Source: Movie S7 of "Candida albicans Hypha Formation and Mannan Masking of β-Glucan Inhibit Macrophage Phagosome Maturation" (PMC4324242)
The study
The authors use live-cell imaging of mouse macrophages that take up the fungus Candida albicans, and test how fungal viability, shape (yeast or hypha) and cell wall composition affect what happens to the phagosome after uptake.

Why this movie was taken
It is one of a set filming macrophage actin with different Candida strains. RAW264.7 mouse macrophages were transfected with LifeAct, an actin-binding peptide fused to GFP (green, reports polymerised actin). They were incubated for 2 h before filming with live cells of the Δmnt1/2 mutant, whose cell wall O-mannan is cut to a single mannose; the fungus forms hyphae. Other movies show wild type and a yeast-locked mutant. Top left: green LifeAct; top right: transmitted light (DIC); bottom left: the two merged. Each time point is a stack of 55 z slices, taken every 50 s, for about 20 min. The paper's figure shows green as a projection and DIC as one slice; the movie is probably the same. No clock or scale bar is visible.

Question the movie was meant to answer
Where is polymerised actin in macrophages interacting with hyphae of this mutant, and does it change over time?

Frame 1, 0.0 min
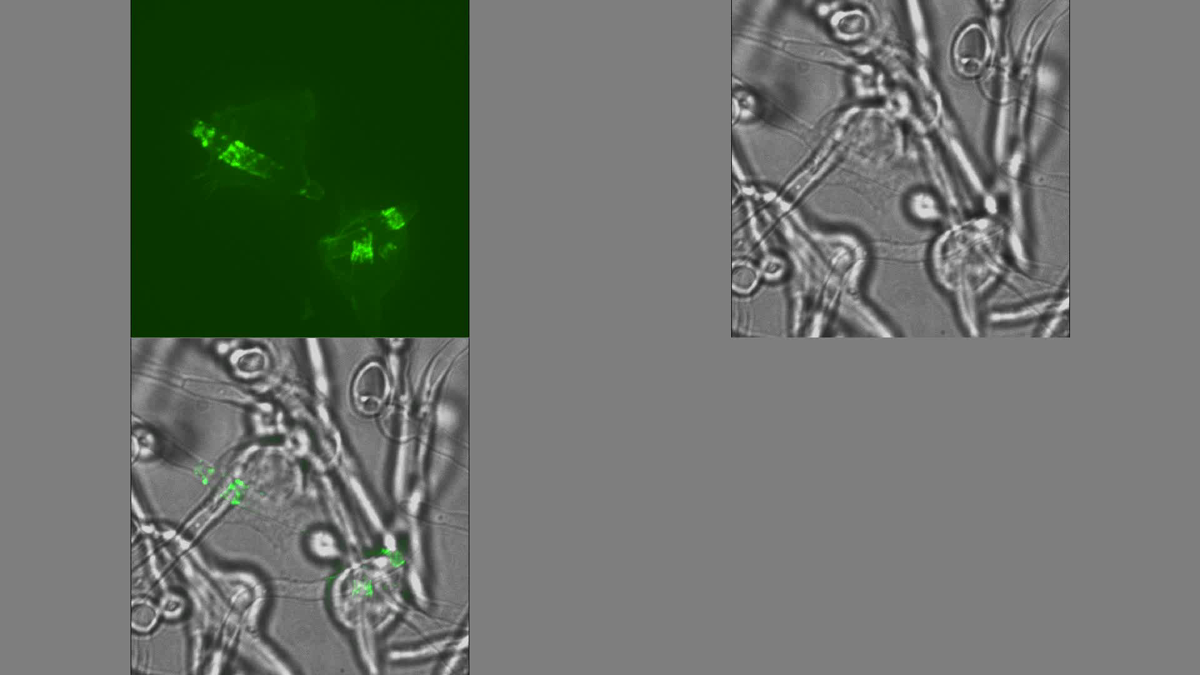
RAW264.7 macrophages are trying to engulf *Candida* filaments that in places outrun the cells themselves. Normally, receptors that bind fungal wall mannans and β-glucan trigger branched actin assembly beneath the membrane. This actin pushes a phagocytic cup around the target, then mostly disassembles once the cup seals into a phagosome. A hypha too long to enclose may prevent sealing, and in other work such stalled cups keep a cuff of actin around the filament (PMC5897098). Here the hyphal wall carries O-mannan cut to one mannose, so the movie tests where actin gathers on this altered surface and whether it persists.

After 2 h of contact, the interaction is well established: hyphae cross the field, and several run into or against macrophage bodies. Two macrophages clearly express LifeAct, and their polymerised actin is concentrated in a few patches while the rest of each cell is only faintly marked. The upper cell has an elongated, punctate, sleeve-like band and, in line with it, a separate cluster where a thin hypha meets its margin. The rounded lower cell has a striped, cuff-like band within its outline, a patch near a hypha at its edge, and a narrow, dimly marked extension, with parallel lines inside it, that reaches the border of the field. These bands are probably actin cuffs around partly engulfed hyphae, but a projection overlaid on one DIC slice cannot prove wrapping, and one frame cannot show whether they are stable or turning over.

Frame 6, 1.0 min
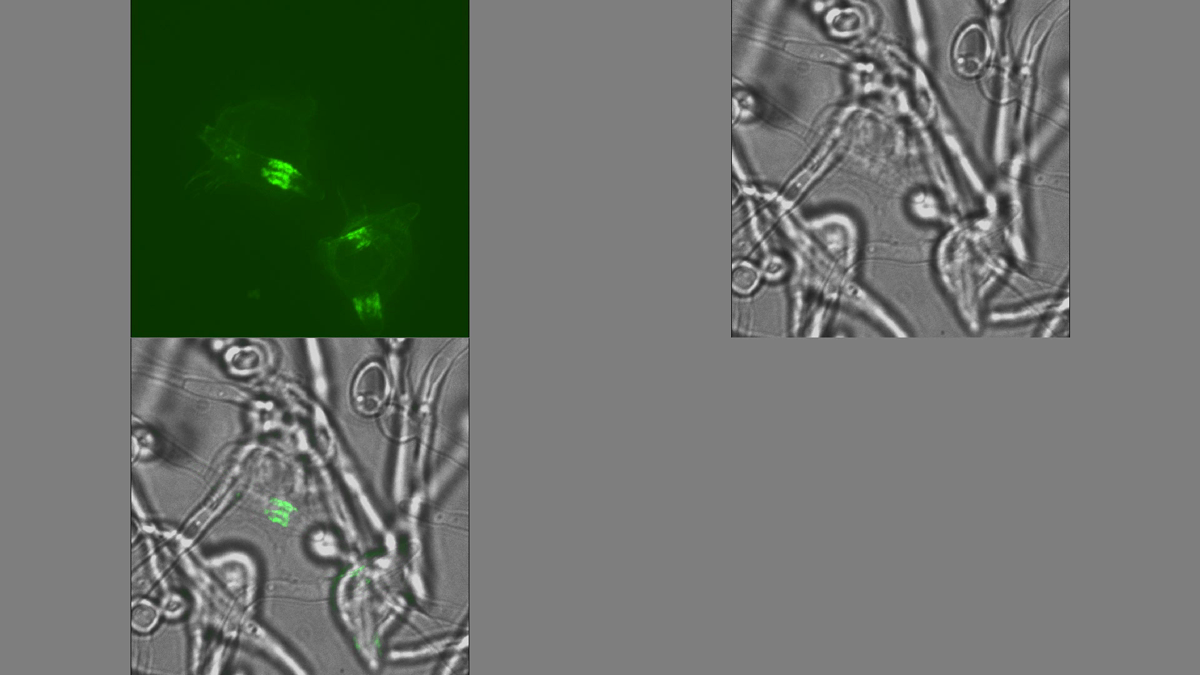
Both macrophages are rapidly rebuilding their actin, so these assemblies are not fixed scaffolds: within one sampling interval, polymerised actin has left several sites and become concentrated at others. In the upper cell, the punctate band and marginal cluster fade as a compact, striped band brightens farther along the same axis.

The lower macrophage changes from rounded to tapered because membrane fills in around its narrow extension, which already reached the edge of the field; no net advance can be judged there. A cuff-like LifeAct band now lies around this extension, with signal on both flanks of its inner lines in the merge, as expected if a hypha runs inside. The cell's patch at the opposite, hypha-contacting edge has gone, while the central band has been replaced by one nearer the upper margin.

Probably, branched actin spreads membrane over the filament while older networks depolymerise and recycle monomers. With 50 s between stacks, a cuff travelling along the hypha cannot be distinguished from one disassembling and another forming nearby.

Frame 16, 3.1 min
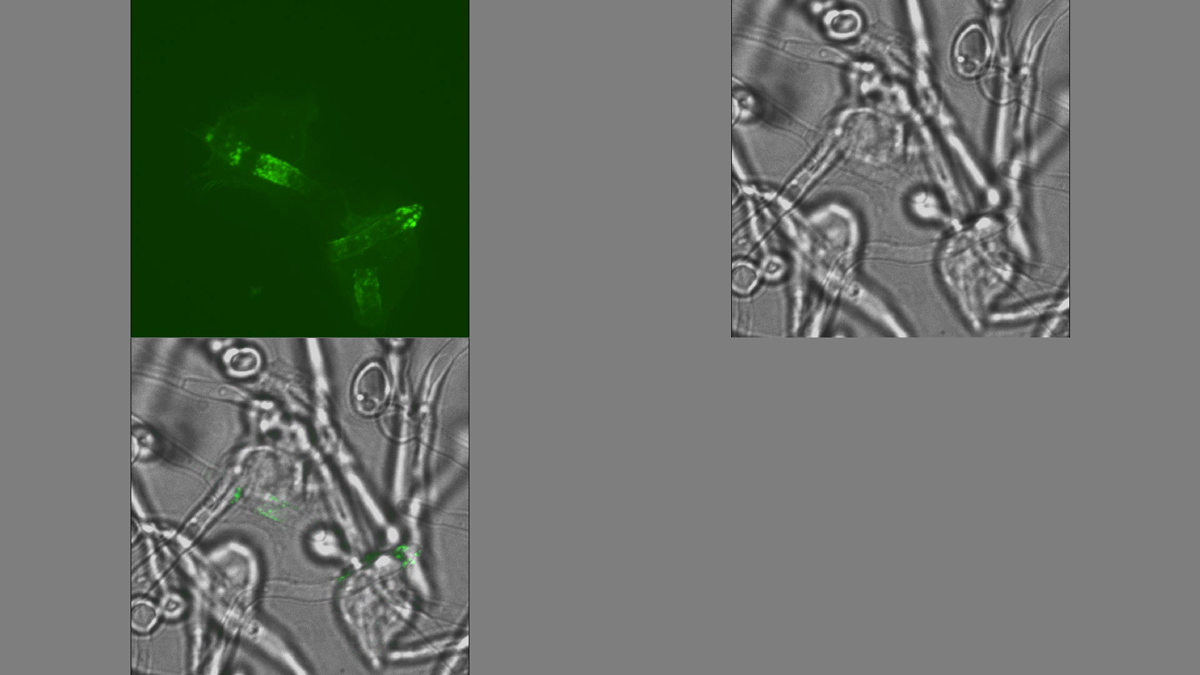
Both macrophages keep reassembling actin along the same few axes, so the sites persist while their actin turns over within a minute or so. In the lower cell, the patch near the upper margin is replaced by one at the outer end of a faintly outlined tube. LifeAct then lines the tube's two long sides, with bright puncta still capping that end. A small ring returns deeper in the cell, where a dim patch stood at the start, and is gone a minute later. In the upper cell, the striped band first moves on to the far end of its axis as clumps, while the cluster relights where the hypha enters at the opposite margin. A minute later the far end has emptied, a long punctate sleeve fills the middle of the axis and a clump lies just inside the entry site.

This geometry suggests actin polymerising on membrane around hyphae, in repeated bursts or waves rather than as a static cuff. Two steps away from the entry site, with that site relighting behind them, fit a wave better than random flicker, but the next sleeve could equally be a new burst. Whether the wrapped ends are open cups or sealed phagosomes is unresolved.

At the lower cell's tapered end the cuff breaks into puncta close to the tip, then a dim sleeve lines the tube toward the cell body, so actin there does not advance steadily in one direction.

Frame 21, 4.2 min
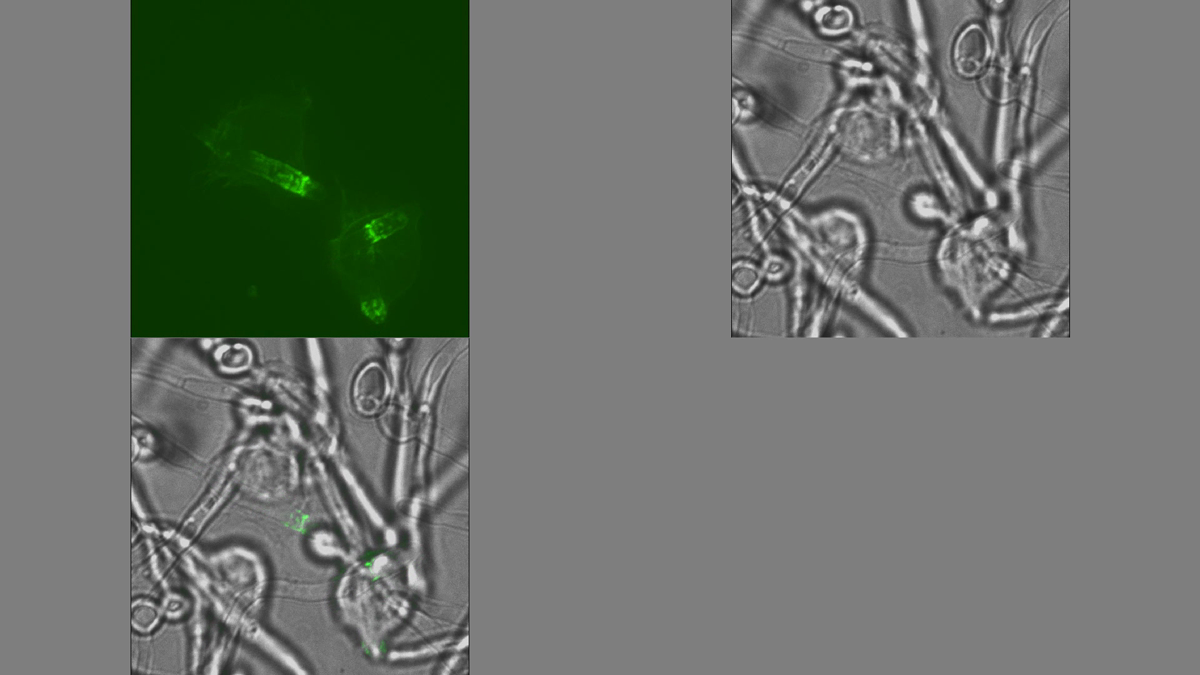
Both macrophages shift their actin along tubes that stay in place, which favours travelling bands of assembly over simple flickering at fixed sites. In the lower cell, LifeAct leaves the punctate cap at the outer end of its upper tube and concentrates about midway along it, brightest on the edge facing into the cell, with a dim outline remaining behind. In the upper cell, the band extends away from the fading marginal cluster and ends in a sharp, bright transverse edge.

Probably, actin polymerises on membrane just ahead of each band while the network behind depolymerises. One step cannot exclude separate new assembly, and the inward shift in the lower cell is not what steady outward cup extension predicts.

At the lower cell's tapered tip, the dim sleeve has been replaced by a compact punctate cap. The tip itself has drawn back slightly from the edge of the field, and no hypha is seen projecting from it; the bright filament beside it is a separate hypha ending there. Actin therefore returned to this end of the tube after its earlier spread, without showing further advance or closure.

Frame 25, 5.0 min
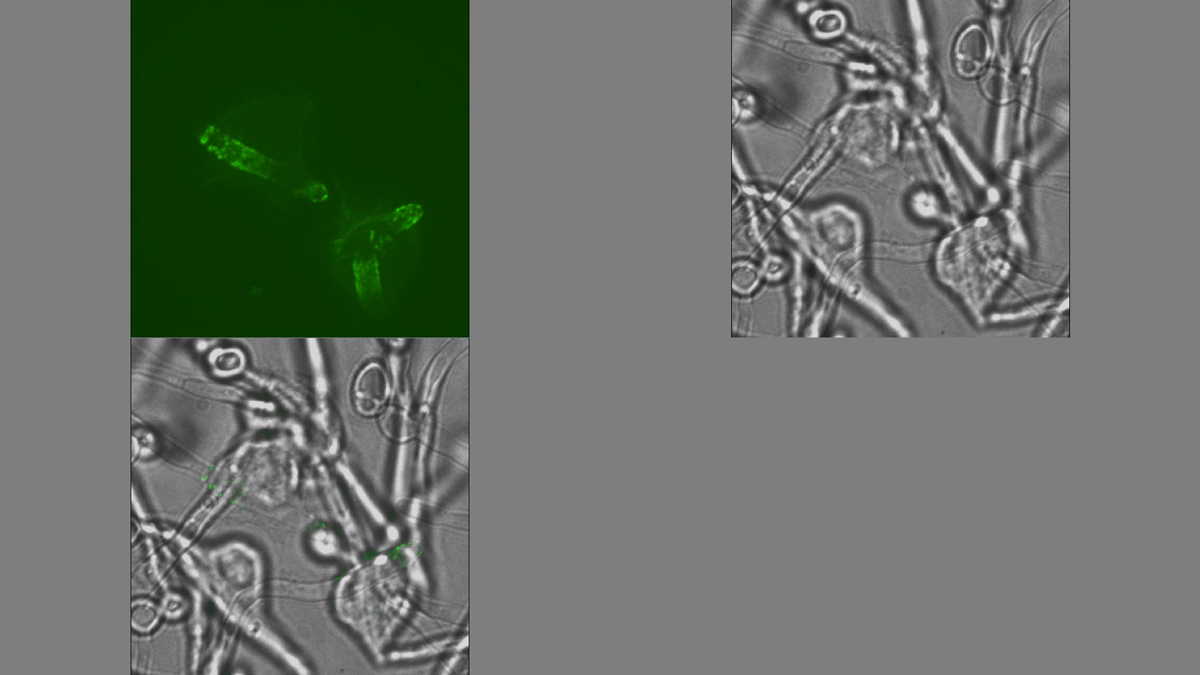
The macrophages now look as if they send successive bands of actin polymerisation inward along the same hypha-associated tubes. In the lower cell, the compact cap at the tapered tip has become a longer sleeve reaching into the body, brightest around its inner part and fading toward the tip. In its upper tube, the midway band is reduced to fragments while a punctate cap returns to the outer end, a second cycle within about two minutes. In the upper cell, the sharp-edged band has given way to a small ring farther along the axis, and a fresh punctate sleeve starts at the opposite end, its puncta flanking a hypha at the cell margin.

Probably, assembly starts near a hypha's entry or at a tube's outer end and spreads along the enclosing membrane as older filaments depolymerise behind it. The ring may be actin around a tube's inner end. The lower cell's tapered tip does not advance and has drawn back a little more, so these bands are not visibly extending the cell along its target there; separate bursts remain possible at 50 s sampling.

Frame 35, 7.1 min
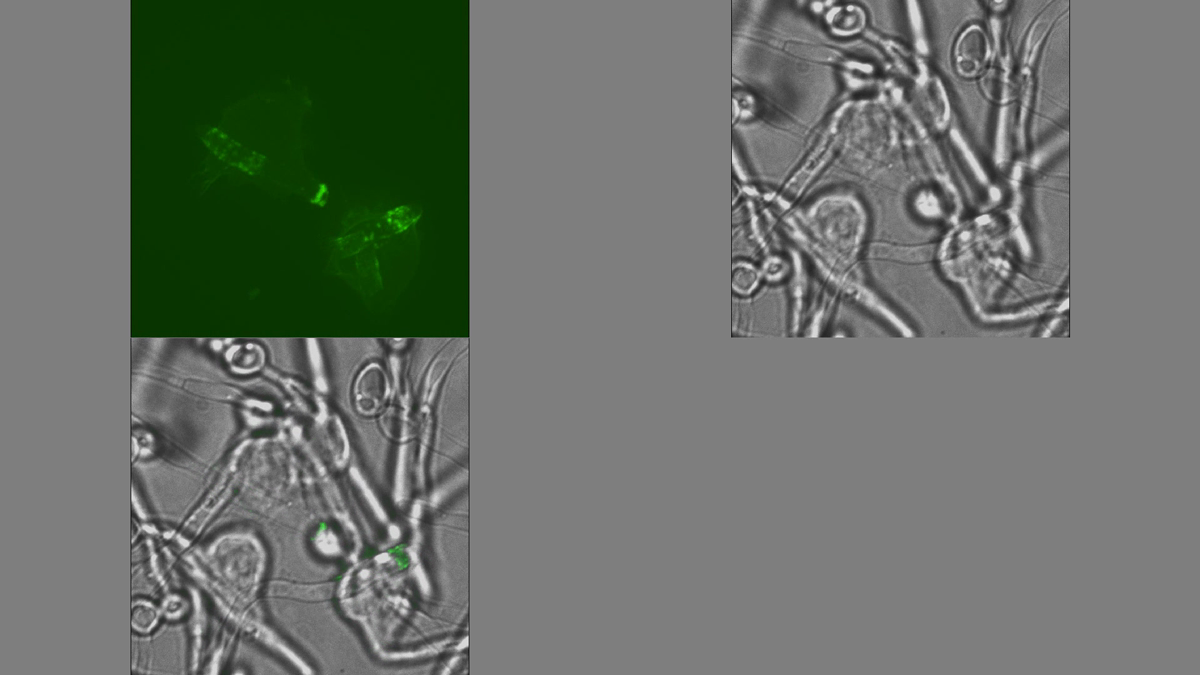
The lower macrophage repeats its actin assembly, each burst retracing the same tubes. In its upper tube, LifeAct moves from the outer cap to a bright striped band midway along, then returns as a punctate cap, so this tube has now switched between the two sites at almost every stack since about 3 min. That alternation is the fastest the sampling can show, so the real cycle could be about two minutes or considerably shorter. The tapered-tip site regains its cap while the upper tube carries the midway band. This cap then gives way to fine lines deeper in the cell, probably residual or new filaments along the enclosed hypha.

In the upper cell, the sleeve condenses into an inner cluster before a dimmer sleeve reappears near the hyphal contact. At the former ring site, signal dips, then brightens into a compact transverse band at the end of an arm of the cell that reaches toward a round fungal body, so that site also re-fires.

Probably, receptor-linked actin nucleation alternates with rapid disassembly, which makes a static cuff unlikely. The inward direction remains provisional. The recurring bands have not visibly led to cup closure.

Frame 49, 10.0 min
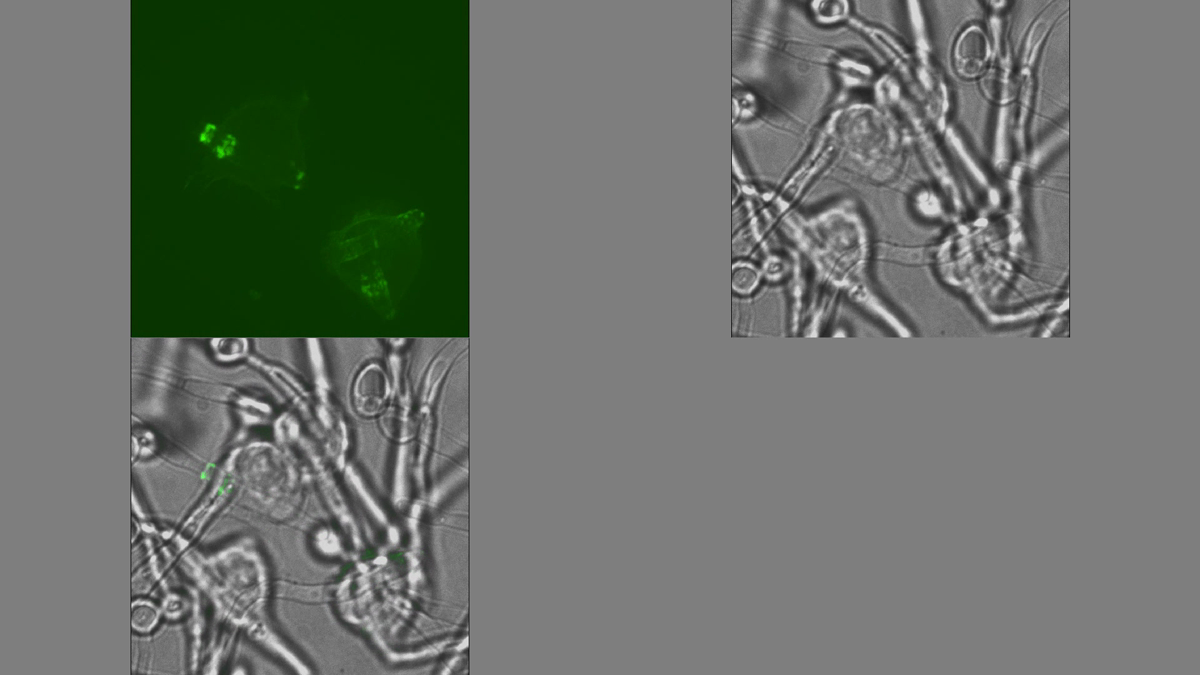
The upper macrophage now carries several actin bands on one axis at once, so assembly and disassembly are happening at different points along the hypha rather than switching the whole tube on and off. Its dim sleeve resolved into a sharp inner band with a faint trail behind it, while a new cap formed where the hypha enters, as expected if a band moves inward and the entry site then re-fires. Later the inner band broke up and faded, leaving the cap and a compact clump just behind it. At the far end the cell withdrew the arm that reached toward the round fungal body; the bright band there broke into puncta, and a small pair of spots now marks the shortened margin.

The entry cap's puncta still flank the hypha in the merge, supporting a cuff. Its presence across successive stacks weakens my simple alternation of bursts with disassembly: this cuff may last, or rebuild between stacks.

In the lower macrophage, the upper tube's cap lengthened into a sleeve, split into clusters and mostly dispersed as LifeAct returned near the tapered tip, so its earlier stack-by-stack switching has lapsed. Probably the tubes fire out of phase, perhaps sharing limited actin or nucleators. The tapered tip has not advanced.

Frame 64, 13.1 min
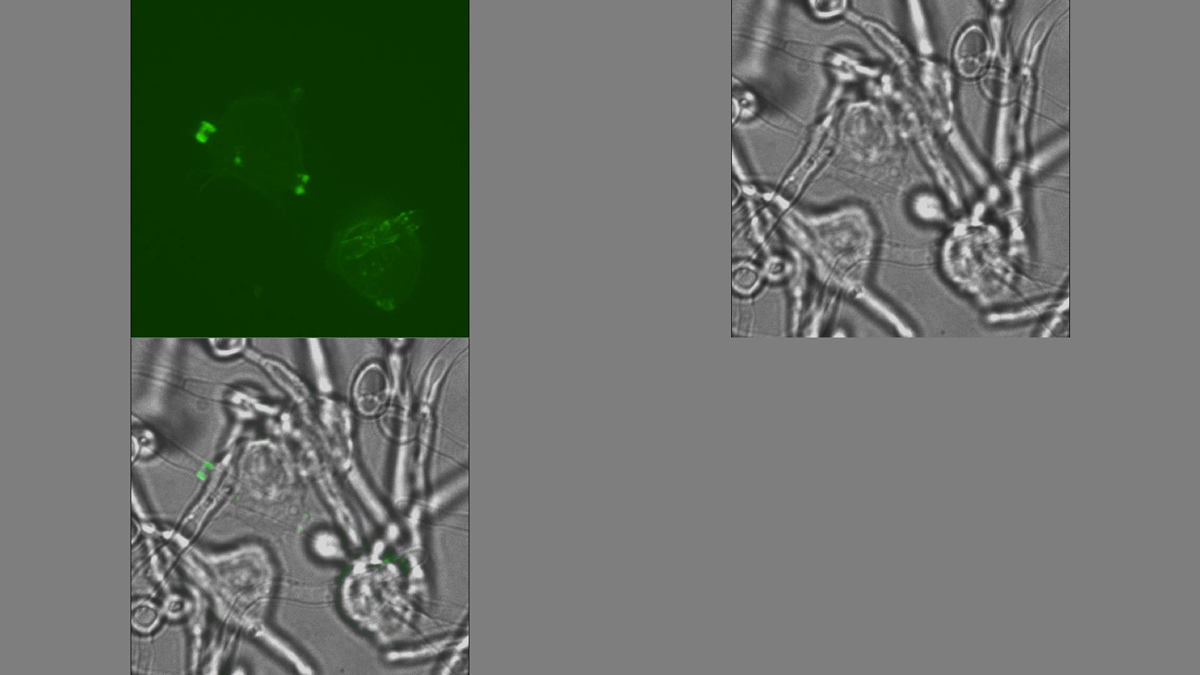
The upper macrophage now separates into two kinds of actin assembly: long-lived cuffs at its margin and a transient band travelling inside. The clump behind the entry cap holds for about a minute, then lies farther inward, and finally shrinks to a small spot at about the same depth. The entry cap stays throughout and ends as two compact bars flanking the hypha, while the pair of spots at the opposite margin also persists and brightens. In the DIC slice one thin hypha appears to run through or beneath the cell from one margin to the other, so both cuffs probably grip the same filament where it enters and leaves. This favours cuffs that are maintained, probably by continuous turnover, around a hypha too long to enclose; that they shed the inner bands is a guess.

The lower macrophage still relocates its actin. Its upper tube goes from a bright midway band to an outer cap, then to fine lines and puncta along its length. A block deep in the cell appears and breaks into puncta as a small cap returns near the tapered tip. My simple picture of tubes firing out of phase is weakened, since the upper cap and deep block coexist. The cell also pulls its tapered tip clear of the neighbouring hypha's end that it had been touching. Closure remains unseen.

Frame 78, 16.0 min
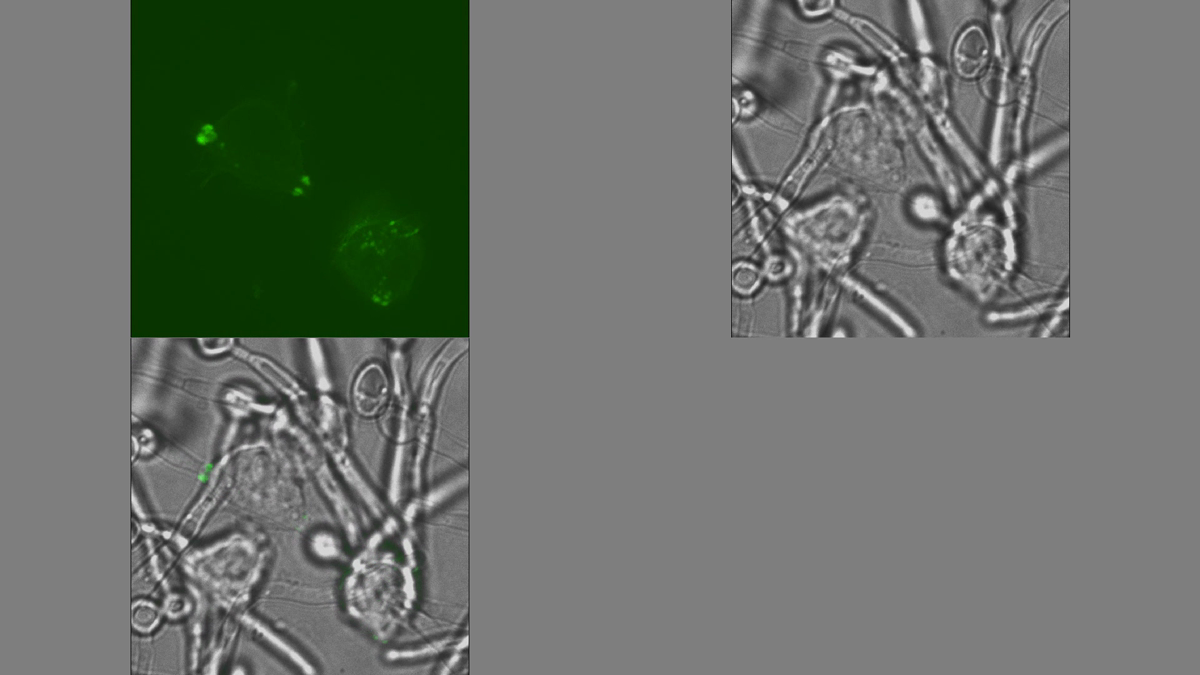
The two macrophages now differ clearly: the upper one maintains actin cuffs, while the lower one keeps sending assembly through its tubes. In the upper cell, the entry cuff changes from two bars to a cluster of puncta but stays at the same point on the hypha, and the opposite pair also remains. The inner spot fades and no bright band replaces it, which weakens my guess that the cuffs shed inward bands. Probably, local nucleation balances filament loss at stalled cup rims, although closure cannot be judged.

In the lower cell, fine lines give way to bright clusters in the upper tube. A long punctate sleeve then lines the deeper tube, followed by a compact cap at the tapered tip as the sleeve disappears. If this is one band, it moved outward toward the tip, so my earlier inward direction was too general; separate bursts remain possible. The tip has by now withdrawn from the edge of the field by roughly a quarter of the cell's width, and no hypha is left projecting from it. The enclosed filament may have been drawn in or bent, or may lie out of the DIC plane. A neighbouring macrophage without visible LifeAct retracts and develops an irregular margin, so the cells remain motile.

